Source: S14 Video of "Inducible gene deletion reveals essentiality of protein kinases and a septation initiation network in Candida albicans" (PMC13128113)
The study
The authors use inducible gene deletion and auxin-inducible protein degradation in the wild-type strain SC5314 to test what selected protein kinases, and proteins that may work with them, do in growth and cell division.

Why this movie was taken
Orf19.193 is an uncharacterised gene followed up while studying the kinase encoded by orf19.3456. The filmed strain has one orf19.193 allele deleted and the other fused to the AID* degron cassette, which also supplies the OsTIR1 gene, so that an auxin analog should trigger degradation of the protein. YPD-grown cells were placed in a 35 mm dish, covered with a YPD agar pad containing 1 µM 5-Ad-IAA and kept at 30°C. Single panel, transmitted-light DIC, no fluorescent marker; one image every 5 min for 24 h. The printed clock (hours:minutes) runs from 00:00 to 24:00. No scale bar is visible in the frames supplied. Untagged, identically treated control cells are in a separate movie.

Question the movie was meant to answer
How do the cells grow, divide and change in shape over 24 h when the orf19.193 protein is targeted for degradation, and what finally happens to them?

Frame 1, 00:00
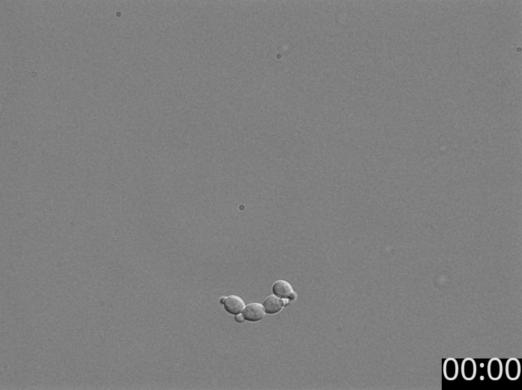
These are four *Candida albicans* cells in the budding yeast form, each an ovoid cell carrying its own small bud. To make a bud, a yeast cell normally focuses Cdc42, actin and secretion on one spot of its cortex, assembles a septin ring at the neck, then swells the bud more evenly. The nucleus divides across the neck, and cytokinesis, septum formation and septum digestion release the daughter. Growth, mitosis and separation must stay coordinated, so a fault in one tends to show up as altered shape, chains or arrest.

The experiment removes the orf19.193 protein, whose role is unknown. This diploid has only one copy left, fused to the degron; 5-Ad-IAA should let OsTIR1 bind it, so that SCF ubiquitinates it and the proteasome destroys it. DIC shows neither this loss nor nuclei, so its effect must be read from form and growth.

At the start the cells look healthy, with smooth outlines, intact refractile bodies and no elongation. The small buds place all four early in the budding cycle, at similar stages. They touch in a short chain, probably as recent relatives not yet parted, which alone is no separation defect. This is the baseline, probably set before much protein has been lost.

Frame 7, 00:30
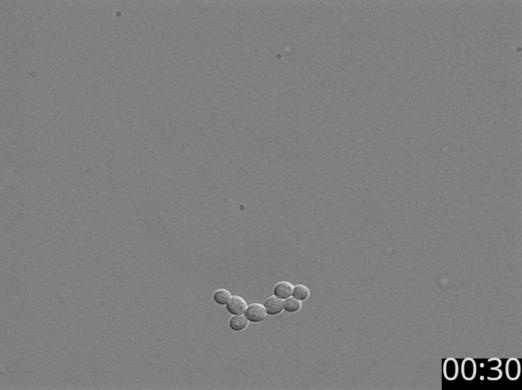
All four cells are putting their growth into their buds, so the secretory and wall-building machinery still works in the first half hour of treatment. Each bud swells steadily from a small knob to a rounded body more than half its mother's length, while the mothers barely change size. That asymmetry fits secretory vesicles and wall synthesis being directed past the neck into the bud. The buds stay round rather than lengthening and their necks remain narrow, which suggests that growth is spread over the bud surface and that the septin-marked neck is intact. The four keep similar pace. Where two buds lie side by side, their expansion probably pushes the neighbouring cells into new positions.

No new bud has appeared, as expected before this cycle ends. Mitosis may be approaching or under way, but DIC does not show it. Either the orf19.193 protein is not needed for bud expansion, or enough of it, or of its earlier effects, still remains.

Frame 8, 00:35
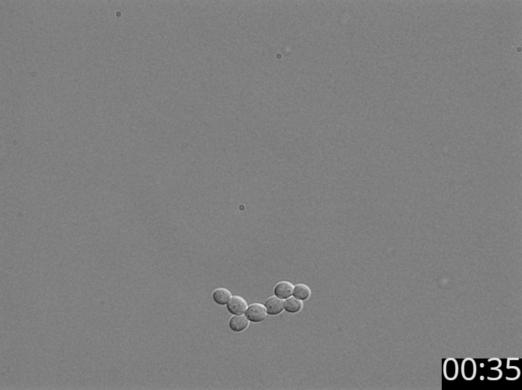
The four mother-bud pairs are still in the same budding cycle, and the buds go on swelling. In these five minutes the projected area of the whole group rises by about 4%, while the mothers hold their size and shape, so the gain is in the buds. That is compatible with continued wall and membrane delivery into them. One short step cannot show a change of rate, but it is broadly in line with the preceding half hour.

The necks stay narrow, no cell has started another bud, and the neighbours keep almost the same arrangement, so there is no sign yet of daughters being released. The cells are probably approaching or passing through mitosis, though DIC cannot show which. Their smooth outlines and intact bodies argue against lysis or an abrupt loss of polarity, but one short interval cannot tell whether the orf19.193 protein is dispensable here or simply not yet depleted enough to matter.

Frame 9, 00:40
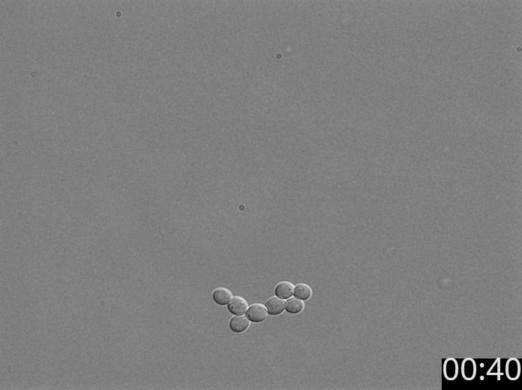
The four mother-bud pairs remain in the same budding cycle, and growth is still going into the buds. The group's projected area gains about another 6% in five minutes, part of which could be a slight change in focus at the cell edges, while the mothers keep their size. All eight cell bodies stay rounded or ovoid and keep nearly the same contacts.

With large buds and no new ones, the cells are probably in mitosis or approaching it. In budding yeasts bud growth typically slows around mitotic exit, as secretion is redirected toward the neck for septum building, and there is no clear sign of that slowing here. DIC shows neither nuclei nor septa, so a cycle running normally cannot be told from an early delay. The lack of elongation or lysis means that targeting the orf19.193 protein has not yet visibly disturbed shape or wall integrity. The more informative test will be whether these cells rebud, and when.

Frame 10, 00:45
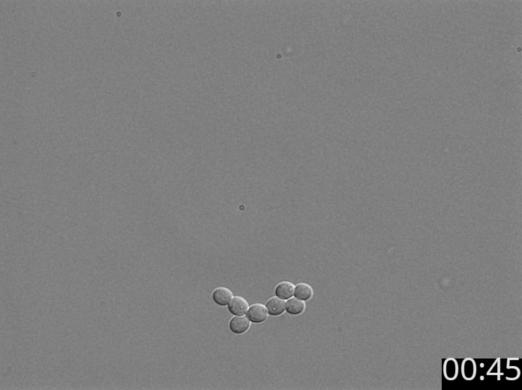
The four mother-bud pairs are still enlarging their buds within the same budding cycle. The step in these five minutes is small, but together with the two before it the group's projected area has grown by about 14% since 00:30, all of it in the buds. They are now close to their mothers' size and have not levelled off. All eight bodies keep their rounded or ovoid outlines and contacts, and none carries a new bud.

Continued swelling means secretion is still directed into the bud, with no visible sign of the pause that normally accompanies mitotic exit and septum building. The continued contact between mothers and daughters does not show whether cytokinesis has occurred, because divided yeast cells often stay attached until the septum is digested. Buds of this size and age are still within a normal cycle, so the growth gives no evidence yet for or against a need for the orf19.193 protein.

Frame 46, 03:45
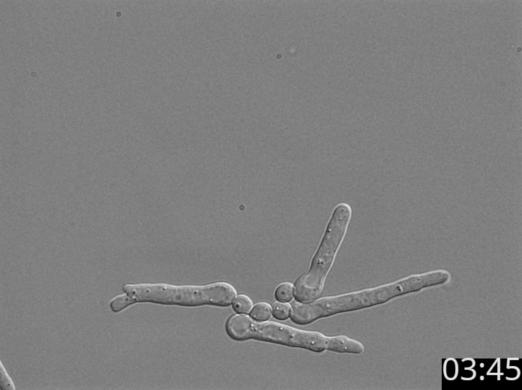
The cells have switched from dividing to sustained polarised growth, each making one long tube. The buds keep enlarging past their mothers, then extend from one end, first in two and by about 02:15 in all four. The longest now spans several mother lengths. The mothers stay small, round and unbudded.

Untagged cells given the same treatment have rebudded repeatedly and are small yeast colonies by this time, so the analog alone does not explain the tubes and depletion of the orf19.193 protein is the probable trigger. With no new budding on the mothers, the likeliest reading is a cell cycle arrest or delay in which Cdc42, actin and secretion remain focused in the bud. *C. albicans* commonly answers cell cycle arrest in this way; depleting the mitotic exit kinase Cdc15, for example, turns large-budded cells into wide filaments [PMC5995815]. DIC cannot place the block. A swollen base and broad tube argue against ordinary hyphae, though not decisively.

By 03:45 two tubes change at the tip: one carries a narrow side outgrowth, the other a constriction with a thinner segment beyond. Polarity is probably being re-established there; neither proves nuclear division. Wall growth remains vigorous, without lysis.

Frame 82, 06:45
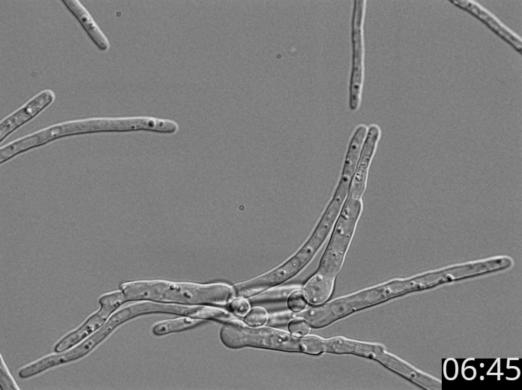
Growth has moved away from the first tubes to a second set of outgrowths from the mother cluster. The first tubes initially lengthen through narrower tip segments, but the three whose ends stay in view nearly stop by about 05:15. From about 04:35 new tubes emerge beside the round mothers, tubular from early on. They bend along their neighbours, run partly out of focus, and probably wedge the mothers apart into two groups; overlap hides some origins.

Cdc42 and secretion have therefore probably repolarised at the mothers. The near-synchronous stall fits competition for polarity factors if mother and tube still share cytoplasm, but failing metabolism or damage in the old tubes is also possible. The renewed outgrowth weakens my idea of a simple, permanent arrest in the first cycle: either the nuclear cycle was delayed and resumed, or bud initiation is running without nuclear division.

Tubes from neighbouring cells also enter the field, so elongation is not confined to this cluster, and no lysis is evident.

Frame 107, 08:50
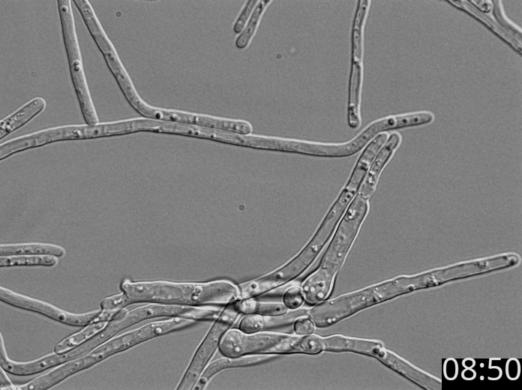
The colony keeps starting new polarised axes instead of returning to round budding. From about 07:05 one fresh tube, then another, emerges around the round mothers and grows out of view, and by 08:50 a short further outgrowth has probably appeared beside one mother. That makes more outgrowths than mothers, so some cells have probably initiated repeatedly, although overlap hides their origins.

The older tubes stay intact but barely lengthen. The later tube alongside the upright first tube has now stalled too, so arrest is not limited to first tubes. Larger inclusions, probably vacuoles or lipid bodies, build up in the upright tube's swollen base. Serial initiation fits polarity factors moving between sites, perhaps as bud-site cycles run without normal nuclear division, but DIC cannot distinguish this from delayed divisions.

A neighbour's tube extends quickly throughout, meets the stalled tips near 08:10, bends along them and pushes them aside. Its tip remains mechanically strong; the turn may be simple deflection or the contact guidance known in hyphae. No lysis is evident.

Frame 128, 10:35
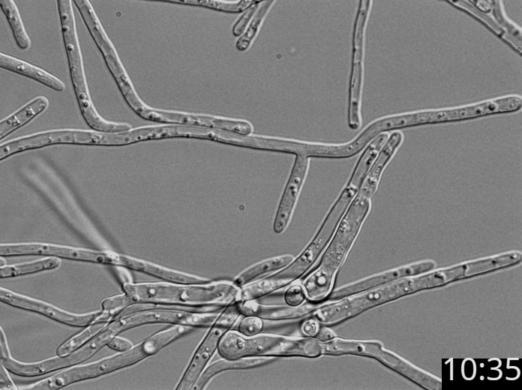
The cells are now re-initiating growth from old tubes as well as from around the mothers, so a stalled tip does not mean a dead tube. A knob at the far end of the swollen first tube on the cluster's left side, stalled for hours, becomes a new tube by 09:10 and grows out of focus. That weakens my suggestion that failing metabolism or damage stopped the old tubes, at least here.

The neighbour's fast tube shows the switch most clearly. Its tip slows progressively, from about half a yeast-cell length per five minutes at 09:00 to almost nothing by 09:45, while a side branch appears well behind it at 09:30 and takes over growth. The slowing begins before the branch is visible, so the tip may have weakened first or already been losing Cdc42 and secretion to the hidden new site. Branching behind a septum into a separate compartment would look similar, since neither septa nor nuclei can be resolved.

New outgrowths also lengthen around the mothers from about 09:40 to 10:00, all tubular. Prominent round inclusions, probably vacuoles or lipid bodies, appear in several older cells, suggesting stress or ageing, but no lysis is evident.

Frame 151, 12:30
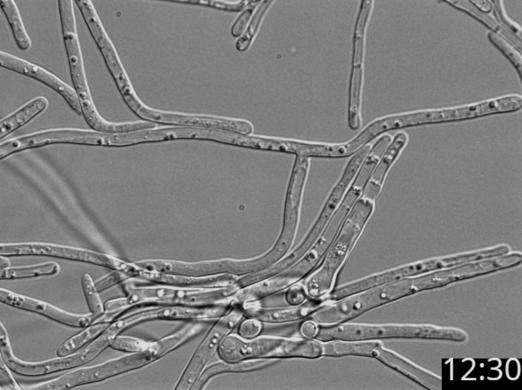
The cells keep growing at young tips while most older tips stay silent. The neighbour's side branch elongates steadily for the whole interval while its parent tip does not advance, which strengthens the idea that the branch has taken over Cdc42 and secretion, unless a septum now separates them. The branch reaches the cluster near 11:15, turns sharply and runs along its tubes, again fitting deflection or contact guidance.

Several outgrowths around the mothers lengthen together: one follows the upright tubes almost to their tips, one catches up with a stalled tube alongside it, and another grows from beside a round mother. A single winner-take-all polarity site therefore cannot govern the whole cluster; these axes probably belong to separate cells or compartments. A short new outgrowth also appears on the left side by about 12:10.

The old upright tube becomes more granular and unevenly filled, with cross-lines that may be septa or shrinking cytoplasm. This suggests declining health, but its wall has not burst.

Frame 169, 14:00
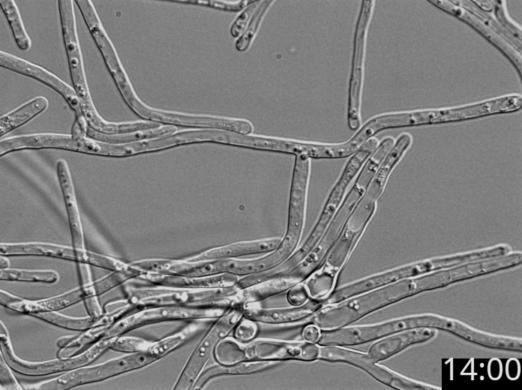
The colony is still shifting growth to new sites while the interiors of its older tubes become vacuolated. The short outgrowth on the left extends steadily into a long tube. By 13:15 a new knob protrudes at the kink where the lower first tube narrows, then becomes an elongated, bud-like branch with a tight base. Cdc42 and secretion have therefore probably been re-established at this long-quiet site, though a septum there could equally make it an independent compartment.

The tube beside a round mother also keeps lengthening and leaves view, whereas most old tips remain fixed. In the upper left, an advancing tube turns along its neighbours and bows the long tube beneath it outward, so turgor and wall strength persist.

In the old upright tube, granular cytoplasm gives way to large clear compartments, probably vacuoles, separated by thin bridges or septa. I earlier read this as declining health, but subapical vacuolation also occurs in normal *C. albicans* hyphae, so shape alone cannot show dying. No lysis is evident.

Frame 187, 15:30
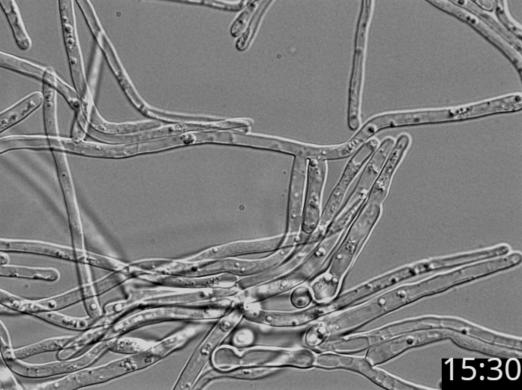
The colony is still moving growth to new sites, and its cytoplasm appears to follow. By 14:10 a second branch emerges from the neighbour's tube right beside the first, on the same side, then grows parallel to it, densely filled with inclusions. Reuse of the adjacent cortex suggests a retained landmark or a nearby septum guides Cdc42 there. Another tube rises out of focus from the upper-left junction. Existing young tips also advance: one crosses the neighbour's first branch into the upright tubes, while the bud-like branch becomes a full tube leaving view.

In the lower first tube, a granule cluster appears to move from the swollen segment past the constriction between 14:00 and 14:30, leaving a clear, probably vacuolated interior. That weakens the idea that a closed septum lies at the constriction. In the old upright tube, bridges between clear compartments shift and disappear, so at least some are cytoplasmic strands rather than septa. This reshaping suggests a living, vacuole-rich interior.

The lower right mother changes differently: by about 15:25 it and the tube base beside it look coarsely granular and more refractile, possibly the first sign of cytoplasm failing there. No tube visibly bursts.

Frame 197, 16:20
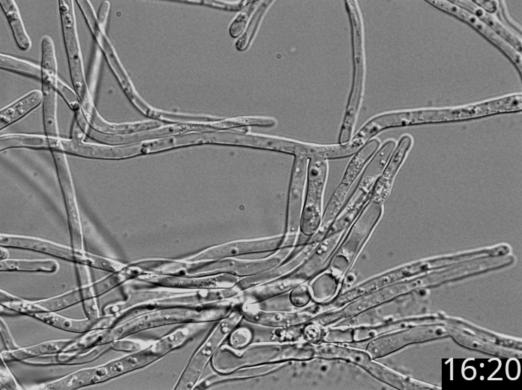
Part of the cluster has now lysed, the first clear cell death in this movie. Within one five-minute step, at 15:35, granular material appears outside the cells around the lower right mother, which was already coarsely granular and now becomes a ragged mass. At the same moment the lower of the two right-pointing tubes, probably that mother's own first tube, narrows and its tip draws back slightly, and the tube growing from beside the mother appears to thin too. This fits sudden turgor loss after a wall or membrane rupture. Mother and tube failing together suggests that they still share cytoplasm, as expected if they never completed cytokinesis, though damage spreading between neighbours is possible; the rupture site is hidden. The spilled material then barely changes.

The lower first tube is displaced and tapers a little, but its swollen end keeps a smooth outline and clear interior, so it has probably survived. The vacuolated upright tube also keeps its outline while its granules gather distally.

Death is local: tips at the upper left keep extending. A tube from above, stalled for hours, bows and its tip moves onto the neighbour's tube. Progressive wall weakness after orf19.193 depletion is possible, but so are ageing and crowding.

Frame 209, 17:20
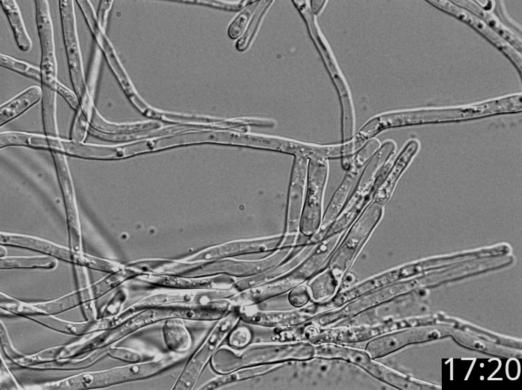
The cluster now combines growth at healthy tips with a new kind of outgrowth, a balloon. Below the left mothers, a round body appears at an inclusion-rich tube end by 16:45 and swells in all directions to wider than its parent by 17:20, when a large compartment, probably a vacuole, fills much of it. Growth there is spread over the surface, much as in the buds of the first hours before they made tubes, so a bud-like start at a new site is a reasonable reading. A weakened wall stretched by turgor would look similar at this stage, and it has not burst.

The tube coming down from above bows against the neighbour's tube, then slips across it by about 17:00 and straightens. Its tip had been still for hours before this, so it may be pushed along from out of view rather than growing at the tip again. An upper-left tip extends out of view.

The old upright tube keeps its outline while its strands rearrange. The ruptured cells do not recover, and a tube beside them becomes more coarsely granular, so deterioration is probably spreading locally.

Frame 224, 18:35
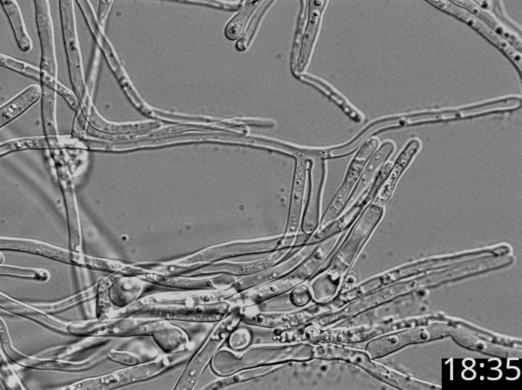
Lysis has spread to the neighbour's long tube, one of the most vigorous filaments here. At 18:15, within one five-minute step, a granular ball of cytoplasm appears where that tube crosses a vertical one; at the same time the tube thins along its length, its distal end draws back into view and its younger branch collapses. Shrinkage so far from the spill suggests shared turgor through a largely continuous cytoplasm. The older branch keeps its granules, so a septum may protect it. A stalled tube at the left edge narrows and retracts slightly by 17:40, probably another turgor loss rooted out of view.

The balloon was not a dead end. From 17:25 it sends out a tube that extends steadily leftward, about one yeast-cell length every 20 minutes, while the swollen base stays behind. Cdc42 and secretion have therefore refocused after a round phase, repeating in an old cluster the swell-then-tube sequence of the first buds. A second rounded body swells beside the left mothers from about 17:55.

The tube from above kinks and its tip withdraws while a broader tube advances alongside it, probably bending it mechanically. Death is no longer confined to the original cluster.

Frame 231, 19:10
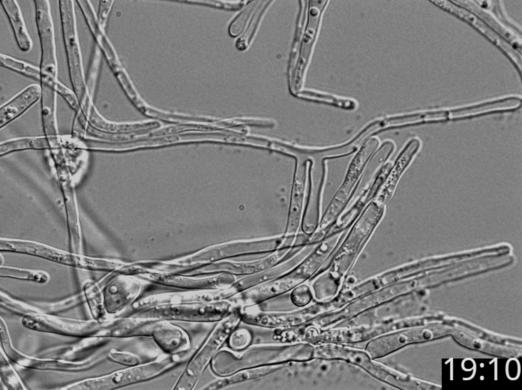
Growth and death now run side by side. The tube that grew out of the first swelling extends steadily leftward with inclusion-rich cytoplasm at its tip, so some cells still sustain polarised secretion and turgor after about 19 hours. The second rounded body, beside the left mothers, hardly widens but becomes less round, while small bodies shift within its large clear compartment. Such mobility suggests a fluid vacuole; whether it will make a tube, hold or burst cannot be told from this.

In the neighbour's ruptured tube, bands that have crossed it since its collapse shift slightly. They are therefore more likely edges of retracting cytoplasm than fixed septa. One of the paired tips at the top narrows and clears at about 19:05, probably losing turgor, though no spill is visible.

The broad tube from above keeps advancing and carries the thin tube's kink with it, swinging its shortening free end sideways. This supports mechanical bending of a slack or weakly pressurised tube. The ruptured cells show no recovery.

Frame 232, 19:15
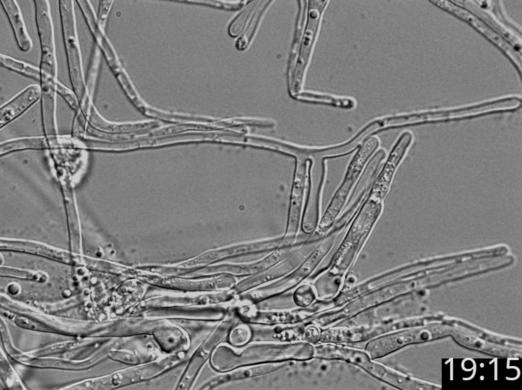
Lysis has now struck the mother cluster on the left, fast enough to happen between two frames. The rounded body with the large clear compartment beside the left mothers loses its smooth interior and becomes a coarse granular mass. Vesicles and droplets scatter around it and past the overlying tubes. This fits rupture of wall and membrane, with turgor driving the cytoplasm out. A wall weakened where the cell had swelled is a plausible cause, though the break itself is hidden and a connected neighbour could have burst first.

Tubes running from this area narrow and flatten, and one in the upright bundle thins and draws back its tip, probably through shared cytoplasm. The old upright tube swings slightly but stays full, so its neighbours' slackening probably moved it. The first swelling, just below, and the tube that grew from it also keep their outlines. Swelling alone therefore does not doom a cell, and failure remains compartment by compartment.

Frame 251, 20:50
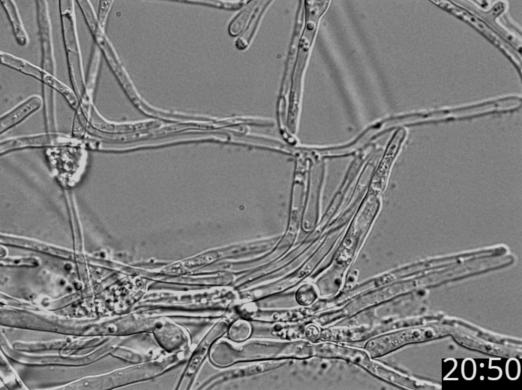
Turgor loss runs through much of the cluster while a few tubes keep growing. By 19:30 the inclusion-rich tube in the upright bundle and the vertical tube leading down from the earlier spill have narrowed. They stay thin, which fits cytoplasm draining through connections to ruptured parts. The spilled material clumps into coarse droplets, with no recovery. The neighbour's older branch now holds broken blocks of cytoplasm between clear gaps, weakening my suggestion that a septum protected it. The old upright tube keeps its outline. So does the first swelling, whose contents still shift while the tube it made runs out of view.

The broad tube from above advances steadily until about 20:30, closing on the neighbour's dead tube. At 20:30, as it pushes past the bend, the thin tube's free end folds down beside it within one frame step and touches the dead tube, as expected of a slack wall; the broad tip then almost pauses. Another tube, out of focus, also elongates steadily from above after about 19:45. Polarised secretion therefore survives in some compartments, so prolonged depletion, if achieved, does not abolish tip growth itself.

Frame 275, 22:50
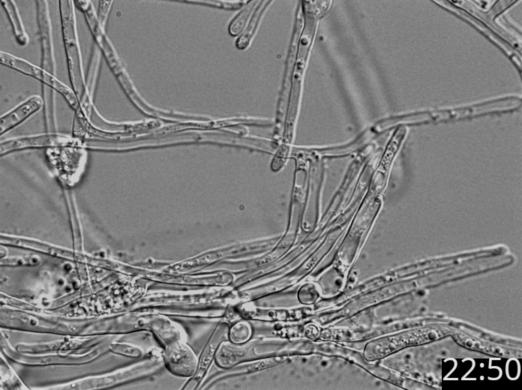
The cluster is still adding growth beside its dead cells. The first swelling below the left mothers, base of the leftward tube, bulges outward on its other side from about 21:55. By 22:30 it carries a second rounded body beyond a constriction. Cdc42 and secretion may have been re-established there, making something bud-like as at its own origin, or a weak patch of wall may be yielding to turgor. Its gradual expansion over about an hour indicates a pressurised compartment rather than a rupture.

The lower first tube, with its club-shaped base beside the round mothers, fails instead, more than six hours after its neighbours burst. At 22:05 its distal part narrows, by 22:10 the swollen base slackens and shrinks back, and fresh granules scatter along the far part. This fits another lysis, probably beginning distally. The granule-filled bud-like branch that arose from it keeps its outline, perhaps sealed by a septum or plug.

The broad tube from above crosses the neighbour's dead tube by 22:30 and keeps advancing, slowly. The old upright tube looks less full by 22:50, possibly early turgor loss, though no spill is visible.

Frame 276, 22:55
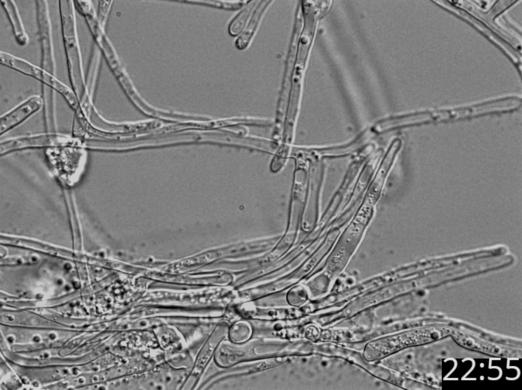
Two of the cluster's remaining pressurised compartments have failed within one five-minute frame interval. The double lobe below the left mothers has burst: both rounded bodies are now a crumpled, granular remnant, droplets scatter widely around it, and the tube that had grown leftward from it has collapsed. Such speed fits a wall and membrane rupture in which turgor drove the cytoplasm out, and the collapse of lobe and tube together shows that they shared it. Rupture soon after the late bulging fits a wall yielding there, but a bud-like growth site with thin new wall could equally have been the weak point; the break itself is not seen.

The old upright tube loses turgor too. It narrows, its tip draws back, its clear compartments vanish and granules are left scattered through an otherwise even interior, probably because vacuole membranes break and contents mix. The round mother at its base shifts as the tube slackens. Simultaneous failure might reflect connected cytoplasm or mechanical disturbance, but no link is visible. The broad tube from above keeps its outline, so death remains compartmental.

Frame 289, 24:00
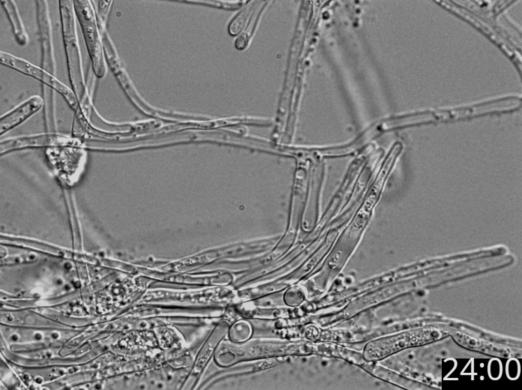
The broad tube from above, until now one of the last vigorous filaments here, dies by turgor loss. It is still intact at 23:10, but at 23:15 it has narrowed and become granular, and its tip has drawn back to the neighbour's dead tube. The rounded body where it enters view is replaced by scattered droplets, so rupture probably occurred there, again at a swelling rather than at the growing tip. Its survival at 22:55 was therefore only a short delay. The old upright tube shrinks further at its base and its loose granules gather into a few clumps, as in a dead cell.

One tube at the upper left nevertheless grows steadily downward to the end, its tip filled with inclusions, so polarised secretion persists at 24 h.

Over the movie, cells targeted for orf19.193 degradation thus switched from budding to repeated tube growth, and many then lysed. Untagged cells given the same treatment multiply as yeast, so the tubes point to a need for this protein in cell-cycle progression. The lysis is probably a late consequence; the control film ends at 10 h, before any tube burst here, so it cannot exclude ageing or crowding.

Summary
A budding *C. albicans* cell normally focuses Cdc42, actin and secretion on one cortical site, then swells its bud, divides its nucleus and separates. At 00:00 four budded yeast cells looked normal, and their buds swelled steadily without a pause, passing their mothers in size soon after 00:45. Instead of a second round of budding, by 02:15 every bud extended a broad tube, several mother lengths long by 03:45, while the mothers stayed small and round. The first tubes mostly stalled by about 05:15. New tubes arose around the mothers from 04:35, and later from old tips and tube flanks, so growth kept shifting to new sites without returning to yeast proliferation. Older tubes became rich in clear compartments, probably vacuoles, by 14:00. The first clear lysis came at 15:35. A rounded swelling from 16:45 made a new tube from 17:25; another, from 17:55, burst. Further lysis came at 18:15, 19:15, 22:05–22:10, 22:55 and 23:15. By 24:00 most of the original cluster was collapsed or granular, though one upper-left tube was still elongating.

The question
Cells targeted for orf19.193 degradation finish expanding their buds, then stop producing yeast cells and grow as long, repeatedly re-initiating tubes (00:45 to 03:45, then 14:00). Wall growth and polarity continue, so a cell-cycle block or delay is the likeliest reading, not a growth arrest. Untagged cells given the same treatment bud as yeast and fill the field by 10 h, so the analog alone does not cause the tubes. Cells depleted of the orf19.3456 kinase or of Dbf2 make similar tubes in their own movies, and so do cells depleted of the mitotic exit kinase Cdc15, which stay mostly binucleate [PMC5995815]. A mitotic exit or cytokinesis fault is therefore a reasonable guess, not a finding of this movie. Many cells finally lose turgor and lyse (15:35, 19:15, 22:55, 23:15), but not all do within 24 h. Dbf2-depleted tubes also burst late, so lysis may be a general end of prolonged tube growth. The movie answers clearly for shape and fate, but only partly for division and cause: nuclei, septa and protein loss are invisible, and the 10 h control is too short to separate late lysis from ageing or crowding.

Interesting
1. Growth switches site repeatedly. The neighbour's tip slowed from about 09:10 and stopped by 09:45 while a side branch appeared at 09:30, and a second branch arose beside the first (14:10). Polarity cycles may run on without normal nuclear division. The switching is clear; the cause is uncertain. Image Cdc42 activity, a septin and a histone marker together.

2. Swellings are both growth sites and places of rupture. The first (16:45) repeated the bud-then-tube sequence of the first hours and burst only after bulging again (22:55); the second burst within about 80 minutes (19:15), and the broad tube probably broke at a swelling (23:15). No break was seen at an advancing tip, though some sites were hidden. New wall made during rounded growth may be weak; I am moderately sure of the association. Test with osmotic support such as sorbitol, wall stains and wall-stress reporters.

3. Turgor loss spread far along some tubes (18:15), and a mother and its probable first tube failed together (15:35), yet nearby parts stayed filled, including the bud-like branch still granular at 24:00. Cytoplasm may be continuous over long stretches, with septa or plugs sealing some segments. The uneven spread is clear, the barriers inferred. Stain chitin, then laser-puncture tubes expressing cytosolic GFP; a membrane-integrity dye would show which segments live.

